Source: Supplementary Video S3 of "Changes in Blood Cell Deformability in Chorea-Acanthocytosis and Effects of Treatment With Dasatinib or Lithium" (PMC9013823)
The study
Chorea-acanthocytosis is a rare inherited neurodegenerative disease (loss of VPS13A) in which some red blood cells carry thorn-like protrusions (acanthocytes). The authors flow human blood cells through microfluidic channels and compare patients with healthy donors, and patients before, during and after dasatinib or lithium treatment.

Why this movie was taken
It is one of eight example clips for the low-shear shape analysis, in which each red cell is sorted by eye by its membrane (normal-looking 'normocyte' or acanthocyte) and by whether it keeps its resting shape or is deformed by the flow. The cell here is classed as a normocyte; the donor and any treatment are not stated. Imaging is label-free, with no fluorescent marker. The square channel is 10 x 10 µm, filmed near its end over about 435 µm. Top strip: the whole field, scale bar 20 µm. Lower inset: enlarged view of the cell, scale bar 10 µm. The printed clock runs from 0 to 328 ms, about 2 ms per frame.

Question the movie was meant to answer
What shape does this red cell have in the flow, and does its shape or orientation change as it travels along the channel?

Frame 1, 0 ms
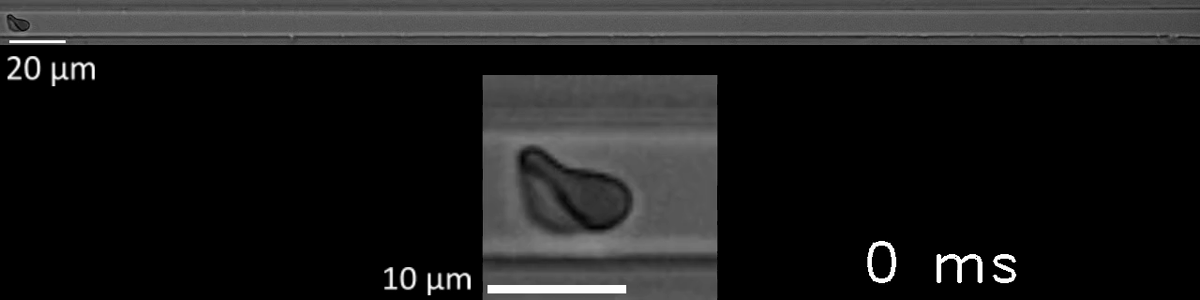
The system is one human red blood cell carried by fluid through a channel about as narrow as a small vessel. The cell has no nucleus. It is a bag of haemoglobin solution enclosed by a lipid bilayer, which is anchored to an elastic spectrin-actin network. Because it has more membrane than its volume needs, it can bend and fold at nearly constant area, and the spectrin network pulls it back toward a biconcave disc once stress falls. In other work, confined red cells commonly become symmetric parachutes (croissants) or off-centre slippers, depending on flow speed, confinement and stiffness. Loss of VPS13A is thought to disturb lipid transfer and membrane-skeleton organisation, so the experiment asks how a cell's shape holds or yields under low shear.

Here the cell is already deformed and is not a resting disc. A thick, rounded lobe tapers into a narrow arm reaching toward one wall, and a paler, thinner part of the cell spans the space beside it, probably a folded or cupped disc seen obliquely. The cell is about 8 µm long along the channel, and its smooth outline without thorns fits the normocyte class. The asymmetry recalls a slipper, but the cell's projected centre lies within about 1 µm of the channel midline. Slippers usually ride farther off-centre and were not found in 10 x 10 µm channels (PMC10994673), so a tilted, lopsided cup is at least as likely. One frame cannot show whether this shape is steady or whether the cell is turning.

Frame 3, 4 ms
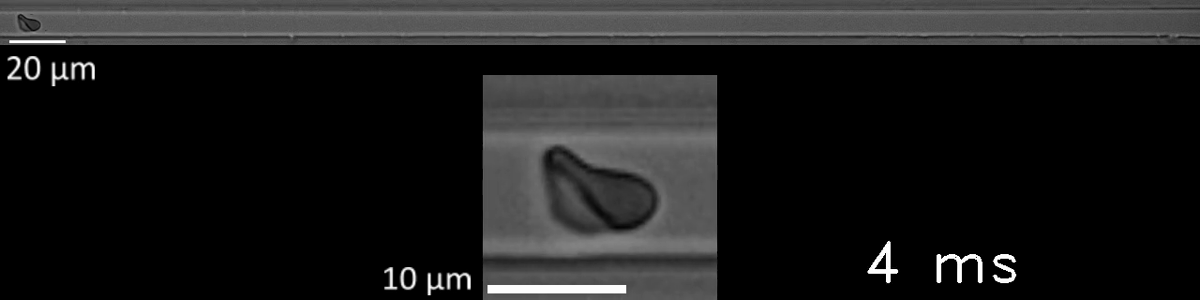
The flow is carrying the red cell along without measurably reshaping it. It advances about 4 µm in 4 ms, roughly 1 mm/s, and this motion sets its polarity: the thick, haemoglobin-rich lobe leads, while the narrow arm and the paler, thinner part trail. A rounded front with a hollow opening to the rear is the usual layout of a cup folded by channel flow. Here the cup is lopsided, with only one long trailing arm. Fluid moves faster at the channel centre than near the walls, so the arm near one wall is probably being held back relative to the lobe.

The lobe, arm and pale region keep the same outline and tilt, so the cell shows no sign of tumbling so far. But 4 ms is short: in other work, a red cell relaxes over roughly 100-300 ms after all stress is removed (PMC7303906), so this could still be one moment of a slow turn. The membrane could also be circulating around the cell (tank-treading), which an unmarked surface would not reveal.

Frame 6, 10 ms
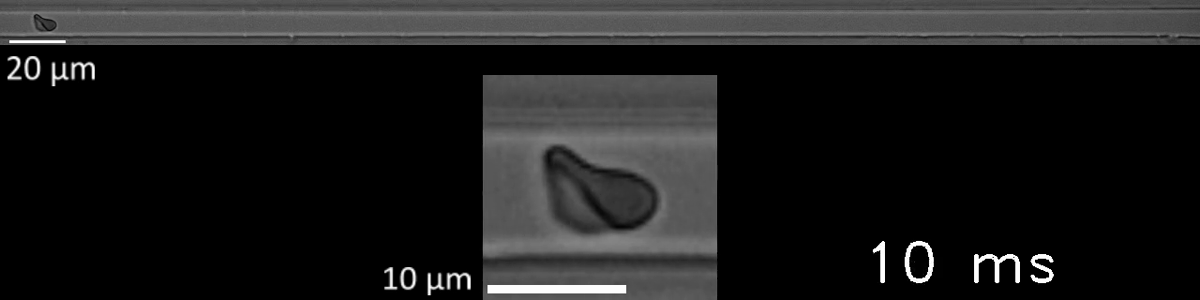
The red cell keeps its shape and tilt while the flow carries it forward at constant speed. It moves about 1.9 µm every 2 ms, still close to 1 mm/s, and the leading lobe, trailing arm and paler hollow hold the same outline and angle throughout.

This steadiness modestly favours a held, asymmetric fold over a tumbling disc. At this speed, the shear between channel centre and wall is probably a few hundred per second, enough to turn a freely tumbling rigid particle in that shear by a visible angle within 10 ms. The cell spans much of the channel, so the opposing shear on its two sides probably largely cancels, leaving little net torque, while the bent membrane and spectrin network balance the remaining fluid stress. A much slower turn is still possible, since the cell has covered only about one body length more, and tank-treading remains untestable.

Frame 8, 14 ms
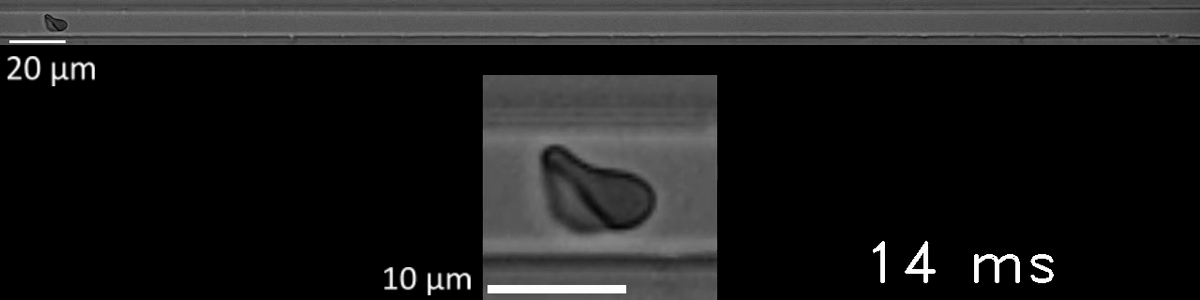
The red cell again travels without visibly changing shape, advancing about 3.9 µm in 4 ms (still just under 1 mm/s) with the same leading lobe, trailing arm and paler hollow. It also shows no clear drift toward either wall. A fluid gap of roughly 1 to 2 µm remains beyond the arm on one side and the cell body on the other, so the arm is probably held back by slower fluid near the wall rather than by contact or adhesion.

A steady position across the channel suggests that sideways forces on this lopsided cell are nearly balanced. That position is close to the midline, where cup-shaped cells usually run, rather than well to one side, as is usual for slippers (PMC10994673). The cell has now been followed for only 14 ms and about 14 µm, a small part of the channel, so slow relaxation or turning farther along is still possible.

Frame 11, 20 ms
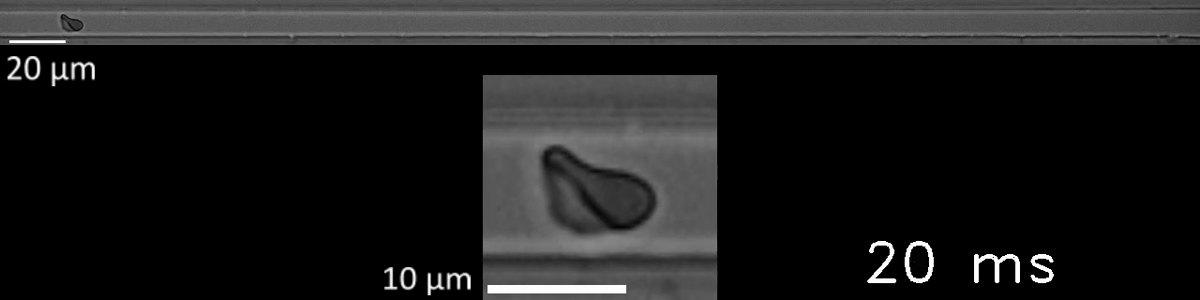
The red cell does not visibly change shape or tilt. It advances about 5.8 µm in 6 ms, still just under 1 mm/s, with the lobe leading, the arm trailing and the same gaps to both walls.

At this scale viscosity overwhelms inertia (Reynolds number roughly 0.01), so the cell cannot coast in an old orientation; any unbalanced fluid torque would turn it at once. The unchanged tilt therefore suggests that net torque is close to zero, which favours a held, folded shape over steady tumbling. The shape itself is less conclusive. Viscous membrane and cytoplasm resist rapid bending, so a slow relaxation toward another form could still be too small to see after 20 ms and about 19 µm of travel. The smooth outline also remains free of thorns, consistent with the normocyte class, but this does not reveal the donor or treatment.

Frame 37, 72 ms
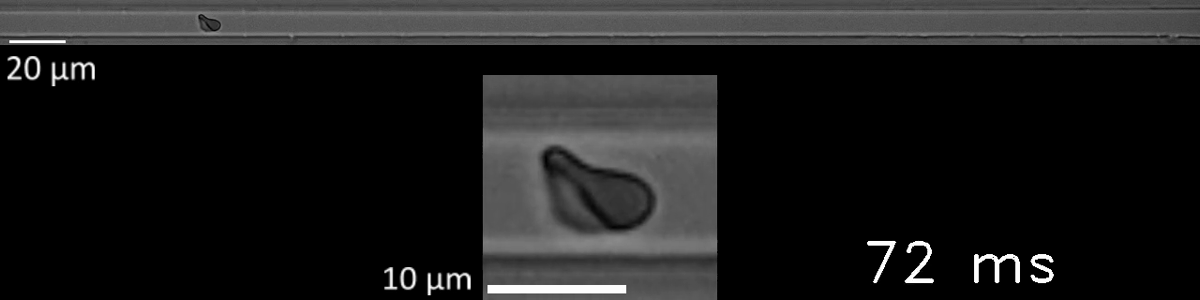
The red cell still holds the same asymmetric fold, but it tightens very slightly. It travels another 50 µm or so in 52 ms, about six body lengths at roughly 0.96 mm/s, with the lobe leading and the arm and paler hollow trailing. Meanwhile its tilt shifts by nearly 2 degrees and the thin, pale trailing part draws in by about 0.2 µm. This is probably a small residual adjustment of the most flexible part of the cell, although a slight change of focus could contribute.

At the shear estimated earlier, a stiff disc tumbling freely would probably have made at least half a turn, so steady tumbling is now unlikely. An undeformed normocyte in a companion clip, carried at only about 0.16 mm/s, passes from nearly face-on to edge-on and back within about 250 ms, so turning is plainly visible in this assay when it occurs. The interval is still shorter than the 100-300 ms relaxation reported for red cells (PMC7303906). A slowly fading deformation therefore cannot be excluded, although a balance between fluid stress and the bent, spectrin-supported membrane, settled upstream, is more likely.

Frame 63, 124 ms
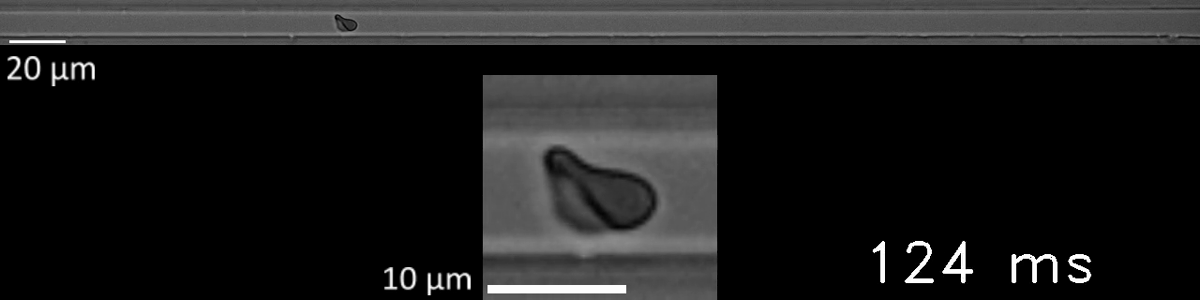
The red cell has settled: the slight tightening seen earlier levels off, and its tilt now stays within about 1 degree. It covers another 50 µm or so in 52 ms, about 0.95 mm/s, with the lobe leading and the arm and paler hollow trailing. Red cells relax over roughly 100-300 ms once all stress is removed, and under flow they return to a flow-adapted shape rather than to a resting disc (PMC7303906). At 124 ms, a fading upstream deformation is therefore less likely, because no unfolding is under way, but it is not yet excluded on time alone.

The flow probably sustains the fold continuously, bending the membrane as fast as the spectrin network would flatten it. An alternative is a stiff cell whose own resting shape is this asymmetric; steady flow alone cannot separate the two, and watching the cell after the flow stopped would. Passing a small irregularity in the wall beside its body at about 100-108 ms shifts the cell's tilt by no more than about 1 degree, so the state withstands at least that slight disturbance. Tank-treading is still invisible.

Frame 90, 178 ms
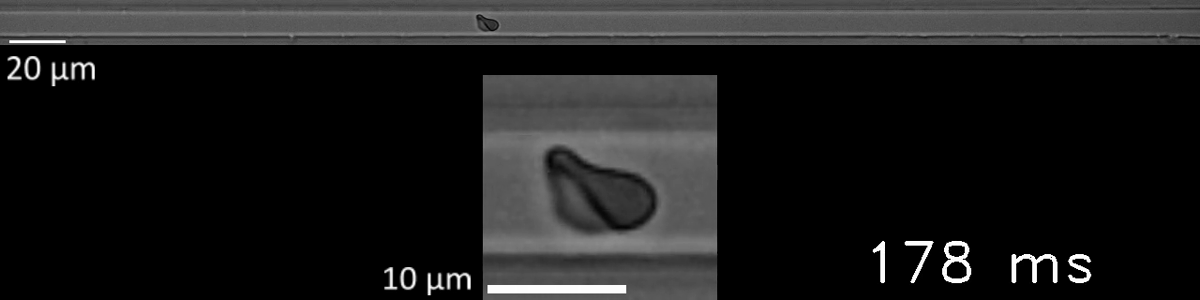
The red cell keeps its folded, lopsided shape for another 54 ms and about 51 µm, at 0.95 mm/s. The leading lobe, trailing arm, paler hollow and wall gaps match the earlier state, and the tilt stays within about 1 degree. The tilt shows no regular swing of even half a degree either, so a fast oscillation is unlikely to have been missed between the compared moments.

The nearly constant speed is independent support for a steady state, because a cell that unfolded or moved toward the faster fluid at the channel centre would be expected to change speed. The cell has in fact slowed by about 1% since the start, too little to imply a new shape; a small fall in the driving flow is one possible reason. After 178 ms and roughly 170 µm, even a slow drift toward a symmetric parachute now looks less likely. The fold is probably passive mechanics, since active, ATP-dependent remodelling of the membrane skeleton generally takes far longer than this transit. Neither an intrinsically asymmetric stiff cell nor tank-treading can yet be excluded.

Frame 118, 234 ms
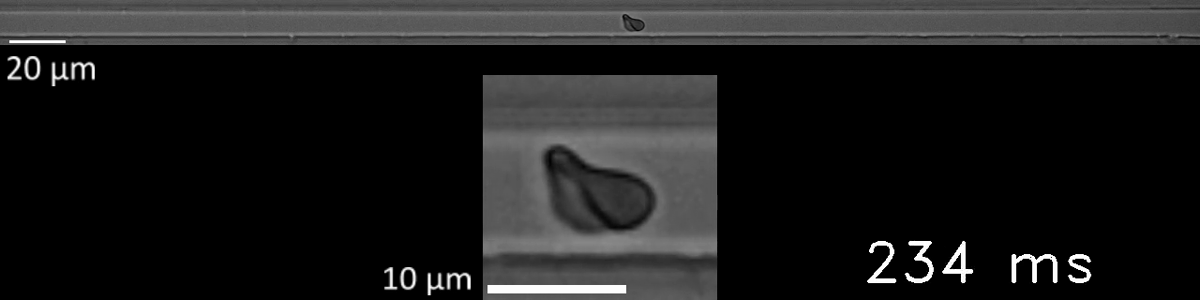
The flow still holds the red cell in its folded shape, but the hollow begins to change. Over another 56 ms and about 53 µm, at roughly 0.94 mm/s, the lobe, arm and wall gaps keep their arrangement. The pale hollow meanwhile grows darker and the fold beside it steepens by about 3 degrees, with the outline's tilt shifting about 1 degree. The cup may be turning slightly toward or away from the viewer, or its thin part may be rearranging; a small focus change could contribute. The arm stays toward the same wall, so any roll about the flow axis is small. Small irregularities in the opposite wall at about 220-226 ms cause no abrupt tilt or shift.

The remaining puzzle is why the cell settled on this shape. In other work, symmetric croissants peak near 1 mm/s in narrow channels. Slippers take over above about 3 mm/s in shallow rectangular channels but were not found in square 10 x 10 µm ones, where most cells run near the axis (PMC10994673). This near-central, lopsided cup is therefore probably a distorted croissant rather than a true slipper. A cell sitting off-centre in depth, out of view, could also look this way. Unusual stiffness or internal viscosity is another possibility, which a single cell of unstated origin cannot test.

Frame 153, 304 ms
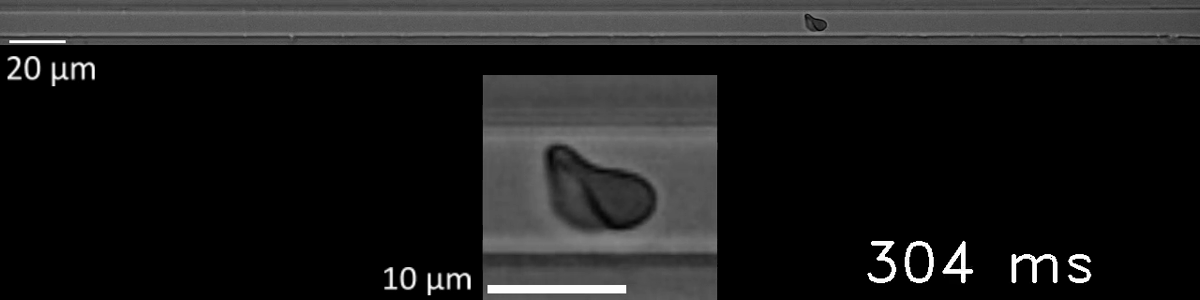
The red cell still holds its deformed shape, with only a slow internal drift. It covers another 66 µm or so in 70 ms, at 0.94 mm/s, with the lobe leading, the arm trailing and the same wall gaps. Its overall tilt stays within about 1 degree of its earlier value, while the fold line between lobe and hollow steepens by a further 2-3 degrees and the pale trailing part spreads back by about 0.1 µm. Such a gradual change fits a very slow turn or rearrangement of the cup, not tumbling, and focus could contribute. The fold has now lasted 304 ms and roughly 290 µm, about one to three published relaxation times (PMC7303906), without unfolding.

Earlier notes called tank-treading untestable, but the steady outline does limit it. In other work, tank-treading red cells usually oscillate around a fixed tilt as the membrane rotates (PMC8767062), whereas simulated parachutes near a tube axis did not tank-tread (PMC8541681). No rhythmic swing as large as half a degree appears here. The membrane is therefore probably circulating slowly, if at all, unless strong fluid stress hides the oscillation. Marking a spot on the membrane would settle this.

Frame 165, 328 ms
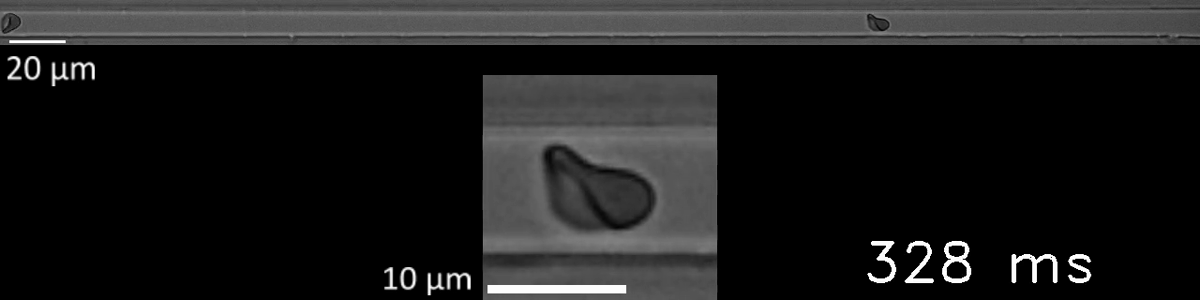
The first red cell ends the clip still in its deformed, lopsided cup. It advances another 23 µm or so in 24 ms, about 0.945 mm/s, with the lobe leading and the arm and paler hollow trailing. Over 328 ms and roughly 310 µm its outline has stayed smooth and thornless, with tilt changes of only a few degrees. The fold line, however, ends about 8 degrees steeper than at the start, and the hollow is darker.

What is new is a second red cell entering upstream from about 320 ms at nearly the same speed. It follows about 310 µm behind, some thirty channel widths. In confined channels, flow disturbances usually fade within a few widths, so the first cell's shape is probably set by its own balance with the flow, not by this neighbour. By 328 ms the newcomer is just fully in view, and it is folded too: a rounded front leads, while a pale hollow and a short, pointed arm trail. Its arm reaches toward the opposite wall from the first cell's. It is shorter and broader, about 7 µm along the channel and 7.5 µm across. The same channel and nearly the same flow therefore support lopsided cups leaning either way, so a consistent bias from the channel is less likely to explain the first cell's asymmetry. Two cells cannot separate stiffness, volume and entry position as causes, or indicate disease or treatment.

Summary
A red cell resists flow with a haemoglobin-filled interior, a lipid membrane with surplus area, and an elastic spectrin skeleton. Fluid stress can fold it without tearing or much stretching, and the skeleton tends to restore its resting shape. Here the cell is already folded at 0 ms: a thick rounded lobe leads, while a narrow arm and a thinner hollow trail, and the cell's centre runs close to the channel midline. By 20 ms it keeps its tilt where viscosity should turn any unbalanced cell, suggesting almost no net torque. By 72 ms steady tumbling is unlikely, and the thin trailing part has drawn in by about 0.3 µm since the start. The shape then holds, apart from a slow steepening of the fold line and darkening of the hollow, clearest after about 200 ms. Wall irregularities at about 100-108 and 220-226 ms cause no lasting disturbance. The cell covers roughly 310 µm by 328 ms, slowing only from about 0.96 to 0.94 mm/s. Continuous flow stress probably balances membrane elasticity. A second folded red cell enters upstream from about 320 ms.

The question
The cell is a lopsided, folded cup with a smooth, thornless outline. The movie answers the question well for the observed stretch: the lobe always leads, the arm always trails toward the same wall, the tilt varies by only about 4 degrees, and there is no tumbling or regular swinging. The change is small but not zero, since the fold line turns by about 8 degrees over the clip. It answers only partly whether flow causes the shape. The fold outlasts about one to three published relaxation times (100-300 ms, PMC7303906). In companion clips, two undeformed normocytes carried at about 0.16 mm/s keep disc-like outlines and turn, while another normocyte at about 2 mm/s is a more symmetric cup. Both points favour flow-sustained deformation, but this cell's resting shape is never shown and the cells may come from different donors. The view is a single projection, and the final 110 µm or so of the field is not travelled. Donor and treatment cannot be inferred.

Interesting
1. The cell is asymmetric near 1 mm/s, yet runs close to the midline. In other work, square 10 x 10 µm channels favour symmetric croissants and show no slippers (PMC10994673), so this is probably a distorted croissant, or a cell off-centre in depth, rather than a true slipper. I am confident of the asymmetry, not its cause. Two-angle imaging, filming the inlet, and then stopping the flow would separate these from an asymmetric resting shape.

2. The outline shows no rhythmic swing as large as half a degree, so membrane circulation is probably slow or absent, although strong stress could mask it (moderate to low confidence). The slow change in the hollow and fold line could be a slight turn of the cup, a rearrangement of its thin part, or partly focus. A membrane-bound bead and two-angle imaging would test both.

3. The second cell is also folded, but is shorter and broader, with a short arm pointing toward the opposite wall. Similar flow therefore supports lopsided cups leaning either way, so a consistent channel bias is less likely than cell-specific causes such as volume, stiffness or entry position. Confidence is moderate for the mirrored fold and low for its cause, because the cell has only just entered. Tracking many cells with measured volume and stiffness would test this.

